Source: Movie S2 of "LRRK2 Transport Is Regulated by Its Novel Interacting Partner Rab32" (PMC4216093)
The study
The authors examine LRRK2, a large protein linked to Parkinson's disease, and Rab32, a small GTPase of membrane traffic. They use binding assays, fluorescence microscopy and cell fractionation to ask whether and how the two are related in cells.

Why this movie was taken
It is one of two live recordings of NIH3T3 mouse fibroblasts co-transfected with LRRK2-GFP (green) and wild-type DsRed-Monomer-Rab32 (red), imaged 48 h after transfection on a Zeiss LSM5 live microscope. Both channels were recorded simultaneously, one image per second; no clock is printed. There are three panels: two single channels in grey and, at right, the colour merge. The panels are unlabelled; judging by the merge, the left is probably LRRK2-GFP and the middle DsRed-Rab32. The merge carries a cyan and a white arrow, whose meaning is not explained in the caption. Scale bar 10 µm.

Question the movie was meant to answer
How are the LRRK2 and Rab32 signals distributed in a living cell, and how does each behave over time relative to the other?

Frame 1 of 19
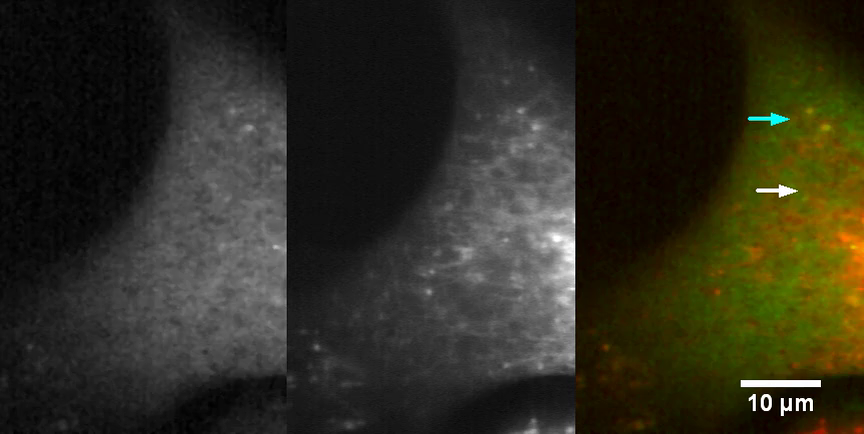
This fibroblast keeps LRRK2 mostly in its cytosol while Rab32 is largely on membranes, so the two proteins share only a few places. LRRK2 is a large kinase with its own GTPase (ROC) domain; in other work it is mainly cytosolic, with a small pool recruited to membranes. Rab32 cycles between a GDP-bound form, held soluble by GDI, and a GTP-bound form anchored by lipid tails; in other cells it serves mitochondria, ER contacts and lysosome-related or endosomal carriers. Wild-type Rab32 should still be able to make this cycle.

Here LRRK2-GFP fills the cytoplasm up to the concave, non-adherent cell edge, broken by small dark gaps that are probably organelles excluding it, and by a few bright spots. DsRed-Rab32 instead marks many puncta and short tubule-like or clustered structures, densest deeper in the cell, probably the perinuclear region where microtubules gather carriers; its haze may be soluble Rab32 or out-of-focus membrane. Near the upper arrow, two spots carry both signals, whereas most Rab32 structures show no matching LRRK2 enrichment.

A single image cannot separate a shared carrier from chance overlap within the resolution limit. Recording both channels simultaneously, each second, tests whether the paired spots travel together. Both proteins are overexpressed, which could itself promote clustering.

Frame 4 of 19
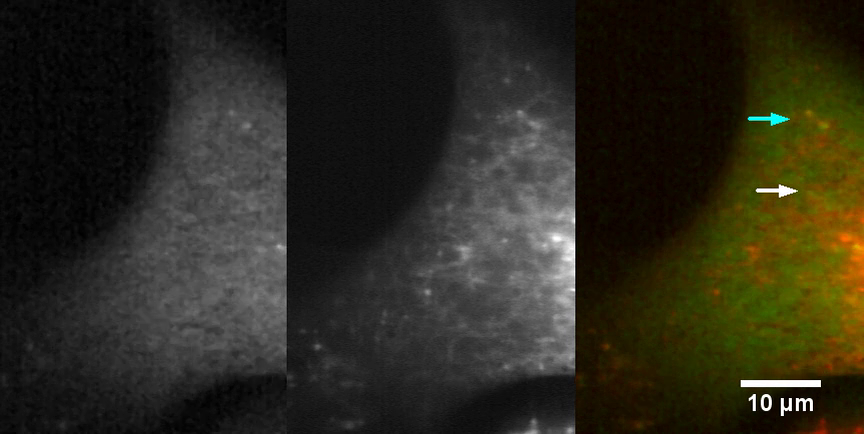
The two carriers near the upper arrow keep both proteins for these three seconds, which makes chance overlap less likely and a shared membrane, or two tethered ones, more likely. The LRRK2 and Rab32 signals stay paired while the deeper spot shifts only about half a micrometre and its neighbour barely moves. In other cells, motor-driven runs often approach a micrometre per second, so these carriers are probably tethered or jiggling in crowded cytoplasm, though a brief pause between runs would look the same.

Most Rab32 puncta and the branched clusters deeper in the cell also hold their places, with only small local rearrangements, as expected of membrane-anchored protein. The LRRK2 between spots shows a fine mottling that changes every second, consistent with a mobile soluble pool plus camera noise. LRRK2 looks slightly dimmer overall, probably from bleaching, so the weaker spots are not evidence that it is leaving the membrane. Nothing distinctive has yet appeared at the lower arrow.

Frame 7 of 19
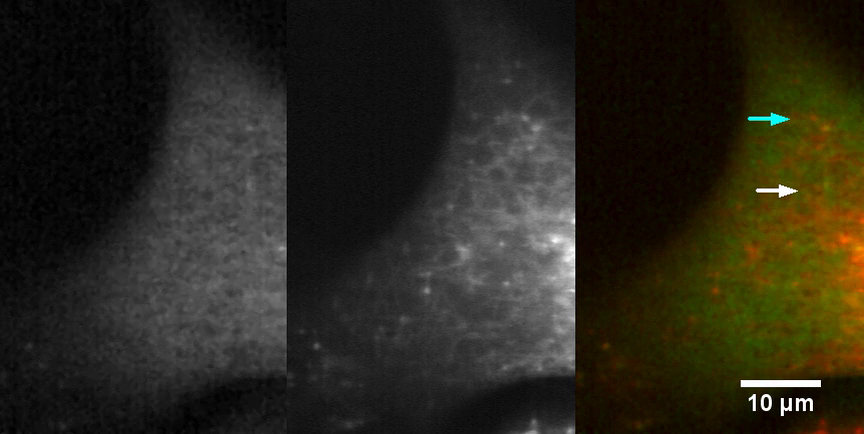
The outer carrier of the upper pair now moves and loses its visible LRRK2, whereas the deeper carrier keeps both proteins. Rab32 on the outer carrier steps about 1 µm toward its neighbour within one second, a motor-like speed, narrowing their spacing from about 2.3 to 1.3 µm; LRRK2 is then no longer detectable on it, although Rab32 stays sharp. LRRK2 may have been released as the carrier moved, or the carrier tilted or shifted in focus enough to sink a weak spot into the cytosolic haze. A swap with a similar Rab32 carrier cannot be excluded at one image per second.

In the last second the deeper carrier steps 0.5–0.7 µm away from its neighbour, and LRRK2 and Rab32 step together, as expected if both sit on one membrane or on two tethered ones. Its LRRK2 dims little more than the cytosol does, so bleaching largely explains the weaker look. LRRK2 also still marks the bright spot beside the main Rab32 mass, undiminished relative to its surroundings.

Deeper than the lower arrow, LRRK2 forms a faint patch, elongated by the end to about 1.5 µm. A carrier, a tubule or fresh recruitment would fit; Rab32 shows no distinct match there.

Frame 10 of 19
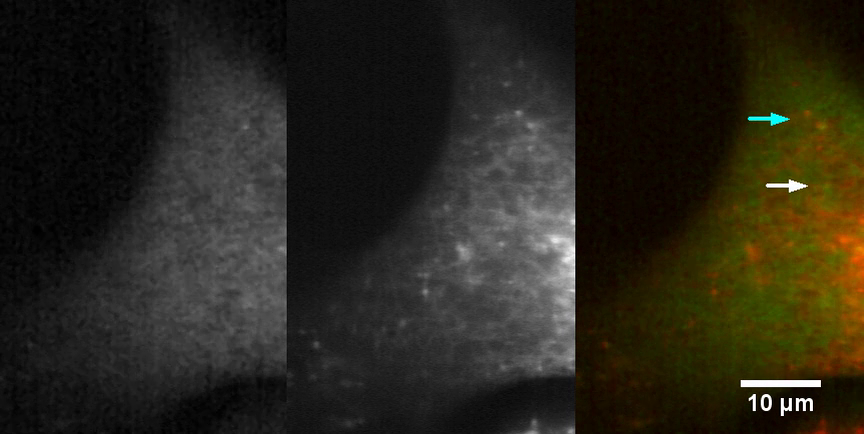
The outer carrier reverses its excursion: Rab32 on it goes back about 1 µm toward the concave cell edge, close to where it sat before, as a membrane held on an elastic tether or moved briefly both ways by motors would. LRRK2 has not clearly come back with it, so for these seconds Rab32 marks this membrane without a detectable LRRK2 partner.

The deeper carrier keeps LRRK2 in every second and also shifts 0.5–0.8 µm toward the cell edge, with both proteins moving together. That shared movement argues against chance overlap. LRRK2 lies about 0.3 µm deeper than the Rab32 peak for much of the time, so two touching membranes or two domains of one carrier are possible, though this is near the resolution limit. The two carriers move differently and are therefore probably separate membranes.

Near the lower arrow, LRRK2 stretches into a short streak, then becomes compact and fainter again, while its centre hardly travels even though the arrow is moved. A flexing tubule or a tumbling carrier is possible. Rab32 still shows no distinct matching structure, so LRRK2 may concentrate locally without strong Rab32 enrichment.

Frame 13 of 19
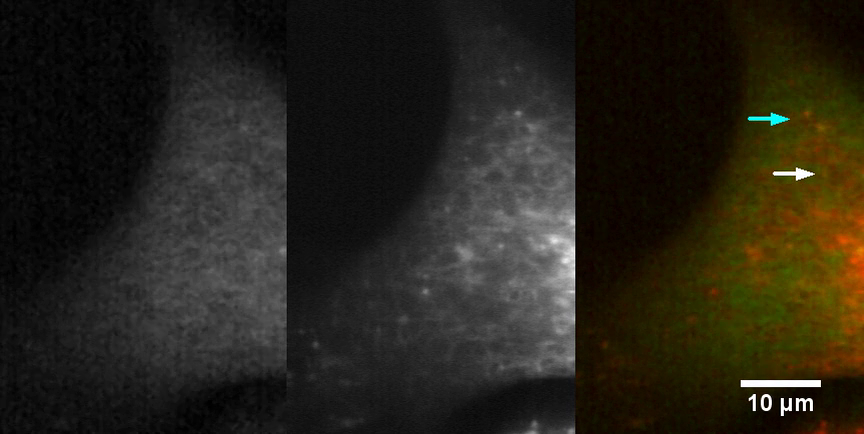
LRRK2 reappears on the outer carrier once this membrane has settled back near its old place: one second into the interval a weak LRRK2 spot lies on the Rab32 spot, and it stays for all three seconds. Rebinding from the cytosolic pool would fit, and so would a return to better focus; the signal is only modestly above the mottling, but its repeated position on the Rab32 spot makes noise alone less likely. The deeper carrier keeps its LRRK2 throughout, with a contrast against the cytosol that mostly reflects the general dimming.

The pair now behaves as anchored rather than transported membrane. Both Rab32 spots end within about 0.2 µm of where they began, with brief jiggling of up to half a micrometre in the deeper one.

Near the lower arrow, LRRK2 can be picked out only intermittently, after two seconds as a small spot about 0.6 µm nearer the upper pair. The arrow moves farther than this, by about 1.7 µm, so the path between sightings is the authors' reading rather than a visible track. Rab32 still shows no matching punctum.

Farther out from the main cluster, the fainter of two neighbouring Rab32 puncta dims slightly but remains visible, perhaps through a small change in focus.

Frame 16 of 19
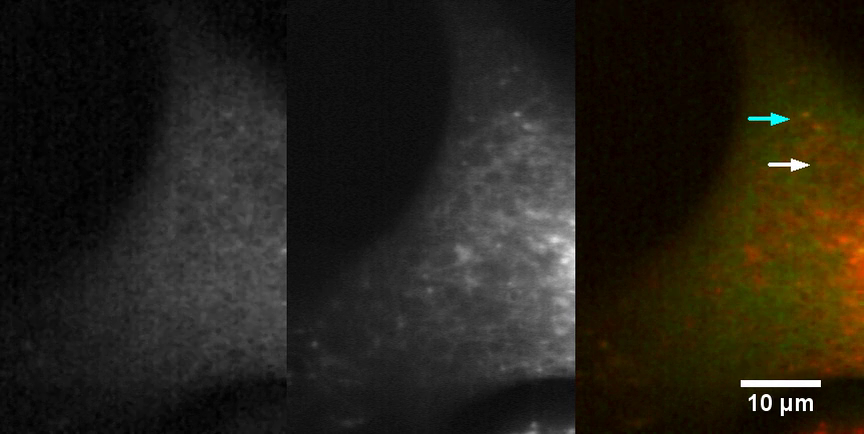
LRRK2 again comes and goes on the outer carrier while Rab32 stays: it is undetectable there for the first two seconds and clear again, exactly on the Rab32 spot, in the third. Repeated binding and release on a lasting Rab32 membrane would fit. Rab32 there keeps its contrast, which makes a large focus change less likely, though a weak spot can still drop into noise. The deeper carrier carries LRRK2 throughout, and both of its signals creep together by about 0.3–0.5 µm toward the nearly still outer one, which supports a shared or tethered membrane.

Near the lower arrow, LRRK2 stands out for two seconds as a compact spot, about 2 µm nearer the upper pair than the earlier patch. It moves about 0.8 µm deeper in one second and is then lost. A fast, small carrier fits this, but without continuous sightings it may be a different structure from the earlier patch. No distinct Rab32 punctum sits on it.

Among the Rab32 puncta farther out, the brighter one steps about 0.6 µm toward the cell interior in the first second, dims by about a third, then stays nearly put. The branched cluster moves much less, so a brief motor-driven step, partly out of focus, is likely.

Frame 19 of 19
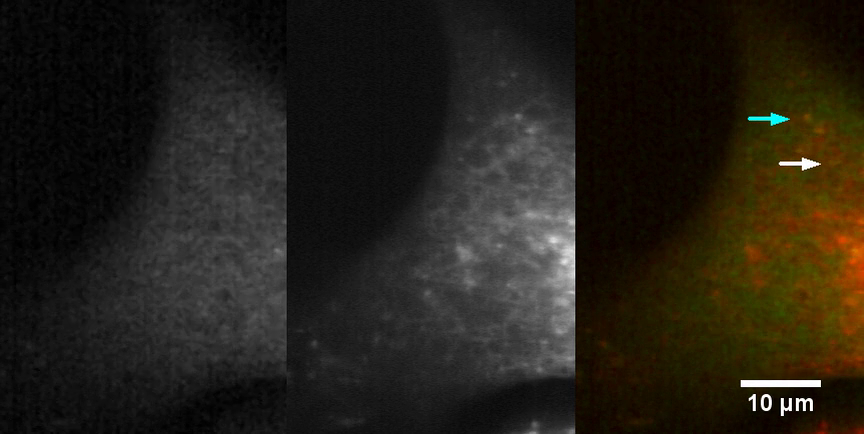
The two upper carriers stay lasting, anchored Rab32 membranes to the end, and LRRK2 remains on both, weakly on the outer one and more clearly on the deeper one until it fades there in the last second. The deeper carrier shifts about 0.4–0.5 µm back toward the interior, again with LRRK2 and Rab32 together, while the outer one moves only about 0.3 µm. Because LRRK2 has lost much of its brightness to probable bleaching, the final weakening is not good evidence of release.

Near the lower arrow, LRRK2 reappears after one second as a short streak about 1 µm long, fades in the next and is then lost. It lies about 0.7 µm deeper than the spot last seen two seconds earlier, which fits intermittent movement of one small carrier but does not prove it. The streak falls on a strand of the Rab32 mesh; since that mesh is dense and hardly moves, a chance crossing is as likely as a shared membrane.

The Rab32 clusters stay put. Over these 18 seconds the two proteins keep largely separate distributions, yet on the deeper carrier they jiggle together from second to second. This supports physical association with one membrane or tethered membranes, but cannot show direct binding.

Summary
LRRK2 stays mainly in the cytosol, while Rab32 mostly marks lasting membranes: puncta, branched clusters and a dense deeper, probably perinuclear, mass. Two carriers near the upper arrow carry both signals at the start. The deeper one keeps LRRK2 for essentially the whole movie, weakening in the last second, and its LRRK2 and Rab32 jiggle together in steps of up to about 0.5–0.7 µm. The outer one keeps Rab32 throughout but shows LRRK2 only part of the time: clear until 4 s, undetectable or doubtful from 5 to 9 s, back at 10–12 s, absent at 13–14 s and present, often weakly, from 15 s. Its first loss coincides with a step of about 1 µm toward its neighbour, reversed by 9 s. Near the lower arrow, a weak LRRK2 patch appears at about 5 s without a distinct Rab32 partner; later LRRK2 spots there are seen only intermittently. A plausible reading is that Rab32 sits stably on membranes, as expected of a lipid-anchored GTPase, and that LRRK2 occupies a few of them, one lastingly and one on and off. Cytosolic LRRK2 dims by about 40% and Rab32 by about 15%, probably by bleaching, which limits claims of release.

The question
The movie answers this partly. Distribution is clear: in every frame LRRK2 is diffuse with rare spots, Rab32 is strongly membrane-associated, and most Rab32 structures lack LRRK2 enrichment. Over time, the deeper carrier gives the best evidence of a link: second by second, its LRRK2 and Rab32 displacements agree closely (correlation about 0.8), whereas Rab32 puncta elsewhere do not share these steps. This makes one membrane, or two tethered ones, much more likely than chance overlap. The movement is local jiggling, so long-range co-transport is not shown. Direct binding cannot be judged here; in other work Rab32 binds the armadillo domain of LRRK2 in vitro, in a GTP-dependent way and with micromolar affinity (PMC10551901), which would allow turnover on a membrane.

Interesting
First, LRRK2 fades and returns on the lasting Rab32 outer carrier (frames 5 to 7, 11, 14 and 16) while its neighbour keeps LRRK2. This could mean repeated recruitment from the cytosol. Confidence is low to moderate, since the signal is near the noise. Spot photobleaching, faster imaging, and Rab32 mutants locked in the GTP or GDP form would test it.

Second, LRRK2 can concentrate without distinct Rab32. The patch near the lower arrow is an early streak (frames 6 to 10), then a compact spot about 2 µm away (frames 14 and 15) and a last short streak (frame 17). The moving arrow joins these, but the gaps leave one moving carrier or several structures possible. In the companion recording of another cell, LRRK2 coats ring-shaped bodies, one about 5 µm across, with little Rab32 on them, and overlaps Rab32 in a bright perinuclear patch. Brighter tagging at endogenous levels, nocodazole, and endosomal or lysosomal markers would help.

Third, between its puncta, Rab32 forms a mesh with small loops around dark interiors (seen in frame 7). It may outline organelles or follow ER. Confidence is low, since crowded membranes can look like loops and overexpression can spread Rab32. Co-labelling mitochondria, ER and LAMP1 at super-resolution would distinguish these.

